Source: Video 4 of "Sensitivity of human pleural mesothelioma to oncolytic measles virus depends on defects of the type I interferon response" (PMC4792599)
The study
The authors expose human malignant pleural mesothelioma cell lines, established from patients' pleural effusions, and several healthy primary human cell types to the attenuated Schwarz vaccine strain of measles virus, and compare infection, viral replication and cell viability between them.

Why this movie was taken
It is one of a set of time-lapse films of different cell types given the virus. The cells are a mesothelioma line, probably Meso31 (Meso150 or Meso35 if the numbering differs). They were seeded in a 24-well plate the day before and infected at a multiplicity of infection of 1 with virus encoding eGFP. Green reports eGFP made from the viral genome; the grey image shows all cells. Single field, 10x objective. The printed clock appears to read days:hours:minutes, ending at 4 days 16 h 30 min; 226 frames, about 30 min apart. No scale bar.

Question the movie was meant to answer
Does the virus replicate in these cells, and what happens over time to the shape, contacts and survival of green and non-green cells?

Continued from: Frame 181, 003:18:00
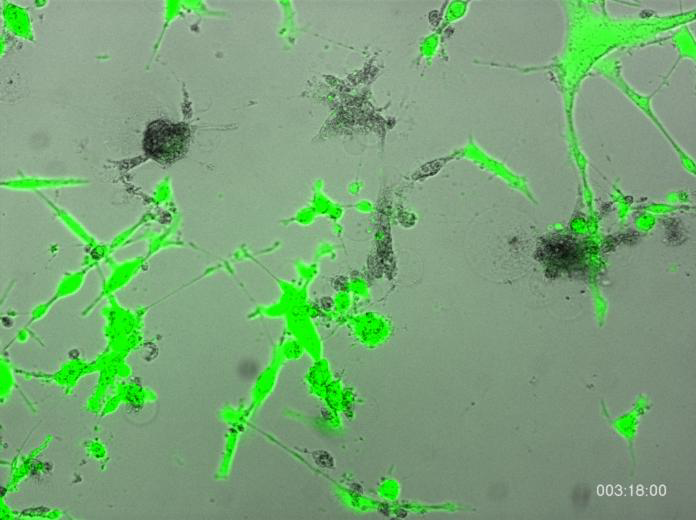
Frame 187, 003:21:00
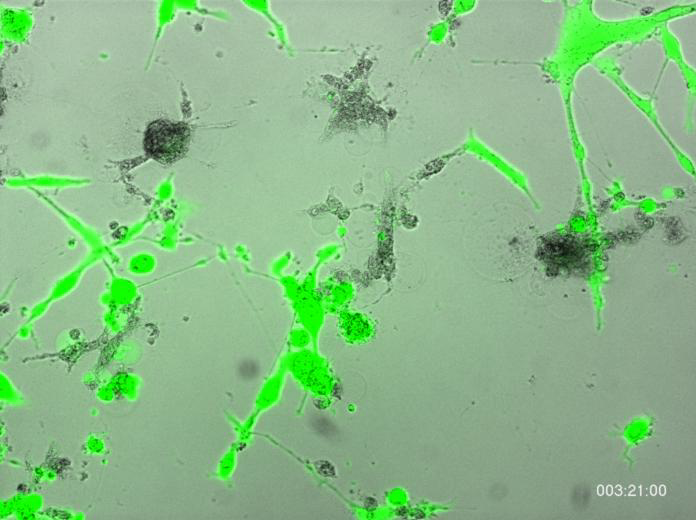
Lysis now reaches the lower-left infected cluster, and again it is selective. The cluster's branched lower part turns granular and loses nearly all its eGFP between 3 days 18 h 30 min and 19:30, while its upper part retracts into a smooth, bright, round body. A bleb beside the dark remains is still bright at 19:00 and fades only gradually to 21:00. Its slower loss supports a partly sealed compartment with a small leak, and the surviving bodies probably did not share open cytoplasm with the lysed part.

The small cell group beside the dead column goes faster: eGFP-positive with a rounded bleb at 20:30, it is dark by 21:00, suggesting abrupt membrane failure. The medium over bare plastic has meanwhile gained a diffuse glow, up by about half since 12:00, as expected if lysing cells empty eGFP into it.

Other infected cells are still at the retraction stage. A spindle cell at the left becomes a free oval by 19:30, and an isolated cell at the lower right rounds up by 20:30. In the lower centre, the granular lobe is pulled against its neighbours by 19:30 but keeps eGFP, so it has not lysed. The pale syncytium stays spread.

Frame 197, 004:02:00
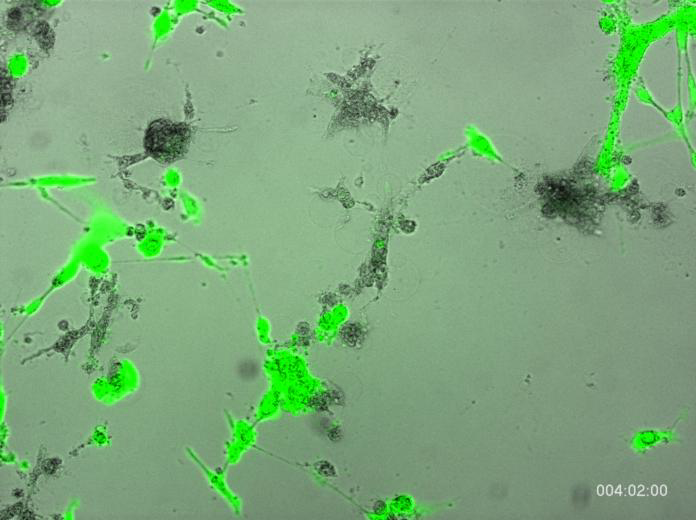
The pale syncytium, spread until 3 days 22 h 30 min, now loses its grip within one half-hour step. By 23:00 its left process has gone, its surface is granular and its shortened arm has hauled the crowded-region syncytium's dark remains upward, a pull that continues to 23:30. By 4 days 0 h 30 min the arm is longer and thinner and the remains have slid partly back, so tension probably eased or the remains' other anchors pulled back. Dead material thus still transmits force without sharing eGFP-filled cytoplasm. The pale syncytium keeps its eGFP at 02:00, so it hasn't lysed.

In the lower centre, a granular round cell goes dark between 22:00 and 22:30, while the adjoining body turns granular and compacts but stays bright. At the left, a branched cell and a round one become a single smooth body by 02:00, by fusion or overlap.

Retraction isn't always terminal: the isolated lower-right cell, rounded earlier, spreads again, and the lowest cell of the lower-central chain lengthens into a spindle. Some heavily infected cells therefore still have a working cytoskeleton.

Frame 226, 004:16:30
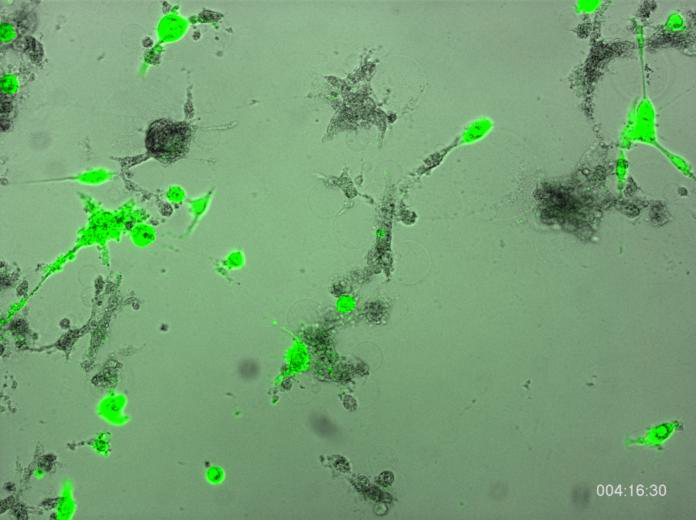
The pale syncytium, the last of the giant bodies on that side, now lyses. Already granular, it is patchy beside a large smooth bleb by 4 days 9 h and nearly all dark by 10:00, the bleb emptying later. The branched cell touching it keeps its eGFP and shortens into a taut, three-armed body, so the two probably didn't share cytoplasm. The lower-central cluster lyses over the same hours, with one adjoining cell staying bright. Before that, its lower chain had come apart by 04:00: the lowest cell, which I cited as re-spreading, rounds up and stays round.

The smooth syncytium at the left stays intact to 15:00, then by 15:30 is contracted, granular and scalloped; its strand to a round cell is lost by 16:30. It still holds eGFP, but this state preceded lysis elsewhere.

Few attached eGFP-positive cells remain among dark debris and bare plastic. The diffuse glow over bare plastic climbs until about 10:00, to roughly twice its level at 3 days 12 h, then levels off, consistent with reporter released by lysis here and elsewhere in the well. Viral gene expression, fusion, retraction and probable membrane rupture thus destroyed most of this culture, though release of new virus wasn't measured and this field has no uninfected control.

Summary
Mesothelioma cells start as flat, motile, separate cells that appear to divide. Measles virus uses their cytoplasm to express its genes, with eGFP as the reporter. From other work, viral H and F at the surface then fuse neighbours.

One cell is clearly eGFP-positive by 14:30, about two dozen by 1 day 1 h and roughly a hundred by 2 days 1 h 30 min, with new positives often beside bright ones. Between about 2 days and 2 days 12 h, boundaries vanish and eGFP evens out, within about two hours in the largest case, as syncytia absorb neighbours. Single infected cells also round up, and a few die early.

From about 2 days 10 h, syncytia contract, probably by actomyosin pulling on failing adhesions. Anchors snap from 3 days 0 h, hauling connected cells along. Blebbing follows, then abrupt eGFP loss, probably membrane rupture: the crowded-region syncytium by 3 days 9 h 30 min, the largest by 12:30, the pale one by 4 days 10 h. Over the same hours the medium over bare plastic gains a diffuse glow, as expected if lysis releases eGFP. At the end, dark remains, bare plastic and few positive cells are left.

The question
The movie answers this partly. Increasing, spreading eGFP from 14:30 to 2 days 7 h 30 min shows strong viral gene expression and strongly suggests replication and spread, but infectious progeny were not measured. The fate of positive cells is clear: fusion (2 days 7 h 30 min), retraction and breakdown (3 days 2 h 30 min), rupture (3 days 12 h), then near-complete loss of the layer (4 days 16 h 30 min).

Non-green cells initially stay flat and move, but few remain by 2 days 12 h 30 min, so uninfected survival cannot be judged. Late dark remains were often previously positive. Without an uninfected control, culture stress cannot be excluded as a contributor.

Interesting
1. Some blebs keep eGFP after their parent body loses it (tethered mass, 3 days 17 h). They may be partly sealed off, or rupture may start in the body. The order is fairly certain, though not universal; the cause is not. Membrane-impermeant dye and a membrane marker would test this.

2. Collapse of one syncytium moves others through strands, and even dead remains are dragged (3 days 23 h). Mechanical linkage is likely; whether it hastens death is a guess. Cutting strands by laser, or inhibiting myosin II, while imaging a death dye would test this.

3. Some infected cells touch syncytia for hours yet stay bright when these lyse. They probably do not share cytoplasm, perhaps because infection lowered their surface CD46, as laboratory-adapted measles strains can do (PMC5035964), or because of their adhesion state. Separateness is fairly sure, the mechanism speculative. Mixing cells carrying two cytoplasmic colours, with CD46, H and F staining, would test it.

